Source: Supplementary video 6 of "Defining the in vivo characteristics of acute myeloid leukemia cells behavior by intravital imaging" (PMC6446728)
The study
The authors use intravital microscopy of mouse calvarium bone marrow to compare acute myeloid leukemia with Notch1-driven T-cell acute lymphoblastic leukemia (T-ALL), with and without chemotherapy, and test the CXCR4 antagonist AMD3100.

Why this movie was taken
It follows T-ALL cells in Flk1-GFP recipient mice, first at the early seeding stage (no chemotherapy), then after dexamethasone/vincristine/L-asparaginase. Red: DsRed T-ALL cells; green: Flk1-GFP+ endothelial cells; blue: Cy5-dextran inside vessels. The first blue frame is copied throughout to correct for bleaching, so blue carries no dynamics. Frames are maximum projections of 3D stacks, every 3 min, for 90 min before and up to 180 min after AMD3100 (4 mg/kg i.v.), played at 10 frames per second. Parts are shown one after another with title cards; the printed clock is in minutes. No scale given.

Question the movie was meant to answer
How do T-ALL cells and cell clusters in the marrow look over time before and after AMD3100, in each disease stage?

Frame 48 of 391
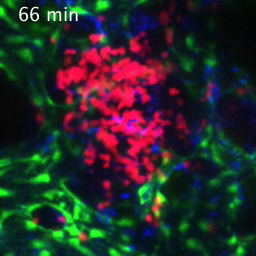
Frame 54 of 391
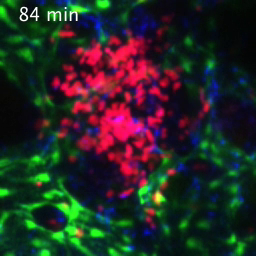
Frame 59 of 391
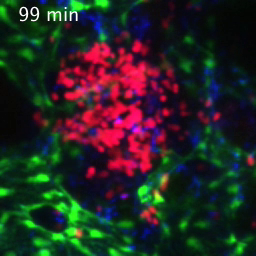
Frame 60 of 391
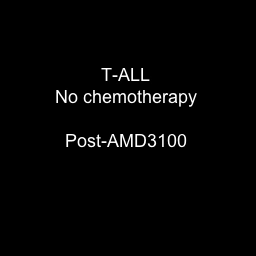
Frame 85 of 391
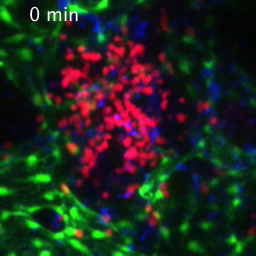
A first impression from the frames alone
T-ALL cells form tight clusters repeatedly at the same central spot, before and after AMD3100. Compact clusters centre on nearly the same dextran-bright spot at 84 min of baseline, and again at 12 and 54 min after AMD3100. Groups remain around it at 78 and 114 min. Between episodes the cluster opens into scattered cells. My earlier note called the 84 min cluster a passing encounter, but its return to one place suggests a fixed cue, such as a phagocyte, a dying cell or an adhesive vessel segment. Return under CXCR4 blockade would make the cue at least partly CXCR4-independent. Simple crowding at the densest point, or stacking through a thick part of the marrow, could look the same.

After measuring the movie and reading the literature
Leukemia cells keep crowding one marrow spot
In one filmed marrow colony, leukemia cells did pack together several times at one central spot before and after a drug, but no more tightly than expected for how crowded that spot already was, and nothing measured shows that they were drawn to it.

The claim is that T-ALL cells in one untreated marrow colony repeatedly form tight clusters at one dextran-bright central spot, before and after CXCR4 blockade, suggesting a fixed cue. The tests that would settle it, headings in the 3D stacks and marking the site for myeloid or stromal cells, cannot be run here.

The clusters are visible. A gap-free packing score finds them at the site in 18 of 34 baseline frames and 10 of 62 frames after AMD3100, strongest at 84 min of baseline and at 15 and 51 min after the drug. The cells turn over, so this is not one bright object. In the first 114 min after the drug, the colony's densest patch is at the site in 25 of 39 frames.

The special status does not hold. At baseline an upper-right spot is compact in 32 of 34 frames and densest in 20, against 6 for the site. After the drug, upper-left positions have as many or more separate, brief episodes. Later the site loses its lead, densest in 7 of 23 frames from 117 min on. Most directly, packing at the site is what its mean density predicts, before and after the drug, or less. Its fluctuations are average. The 51 min cluster coincides with a focus or depth disturbance.

The dextran link is weak. A blue spot lies within the clusters, but several similar patches have no excess of cells. Red is modestly higher on the bluest pixels overall, which crosstalk can contribute to. The blue channel is also not frozen in this part, contrary to the legend.

The simplest reading is a lasting patchwork of dense places in a slow population. Density maps stay correlated across the injection, and the paper's seeding T-ALL cells move slowly, then become slower and less exploratory after AMD3100. That slow motion preserves the pattern is inference. Persistent dense spots also occur in two of three other movies.

Evidence is limited: one colony, and small planted inward movements were not reliably detected. Weak attraction is not excluded. After the drug the site was denser than any comparison place, so its expected packing there is extrapolated. The shift of the densest place from upper right to centre across the injection is unexplained; retention by something other than CXCR4, refocusing or chance would all fit.

The paper shows this field in Fig. 4c and plots only total fluorescence. The nearest outside paper opened describes standing plasma-cell clusters in marrow. What remains new is a description of recurrence in one colony.

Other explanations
Percentages overlap because rivals can act together.

1. Depth stacking or refocusing (about 25% as a main cause of the tightest frames; likely contributor at 51 min). For: maximum projection; red and reference green dip together around frames 114-116; blue pattern at the site changes across the injection gap (correlation 0.31, against 0.79 within baseline; 0.77 in an outer region). Against: green at the site changes little across the gap (0.70 against 0.76); the 15 and 66 min episodes have no such dip.

2. Fixed local cue such as a dextran-laden phagocyte or adhesive vessel segment (about 12%). For: a small blue spot lies within the tightest frames, and a low-red blue patch is found near it in all 5 windows. Against: other blue patches have no red excess (0.64 at (131,92) in most windows; 0.66-0.82 at (73,112); 0.9-1.1 at (100,100)). Mixed: blue high-pass against red correlates -0.13 to 0.09, but in low-red frames 0.17 to 0.40, and red is modestly higher on the top 5% blue pixels in all 5 windows (1.20-1.35 against 1.05-1.13); crosstalk can contribute. Blue cell identity is untested.

3. Preferential retention or survival at the site after the drug (about 12%). For: mean red falls 162 to 127 at the site and 136 to 98 at top right across the gap, then to 113 and 79. Against: one colony, small relative difference, possible refocus; site is no longer leading at >=117 min.

4. Gathering at a dying cell (under 5%). No fragments seen at the site before an episode by eye; not measured.

5. Crosstalk: accounts for part of the magenta, not for the red packing.

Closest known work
PMC6446728 (source, opened in full): same movie; slower and less exploratory T-ALL cells and shrinking clusters under AMD3100. It does not map dense spots.
PMC11186632 (nearest outside paper, opened at selected passages): marrow plasma cells cluster, slow down inside clusters, and clusters depend on APRIL. Same idea of a standing marrow cluster; differs in normal cells and in a demonstrated dependence.
PMC9648966 (opened at selected passages): plasmacytoid dendritic cells arrest and cluster in relation to CD169+ macrophages in infected marrow. Same candidate cue, different cell and setting.
PMC10560206 (opened at selected passages): T-ALL survival needs integrin-mediated contact with myeloid cells; it cites prolonged contacts seen in thymus. Makes a cue plausible, does not show recurring marrow clusters.
Left as new: only a descriptive recurrence at one place in one T-ALL colony, explained by its density. The source's reference 5 (earlier T-ALL intravital study) was not found and not opened.

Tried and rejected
- Poisson stamping null: rejected, it underpredicts packing everywhere.
- Fluctuation and inner-versus-ring tests for inward flow: ordinary at the site, but low power on planted contractions.
- Packing against local density, raw and per-frame normalised: site as expected or below. Density is measured from the same red intensity, so this tests excess packing, not why the place is dense.
- Blob density: also shows a stable patchwork but gives the site no special rank (p=0.999 against shifted maps).
- Dextran patches as general attractors: not supported, with mixed correlations reported above.
- Cell tracking in the projection was not attempted: 3 min steps and close neighbours were judged too ambiguous.
- Correction to my first draft: the post-drug share is 10 of 20 detections, not 12 of 22; site clusters also occurred earlier in baseline; the last is at 66 min.

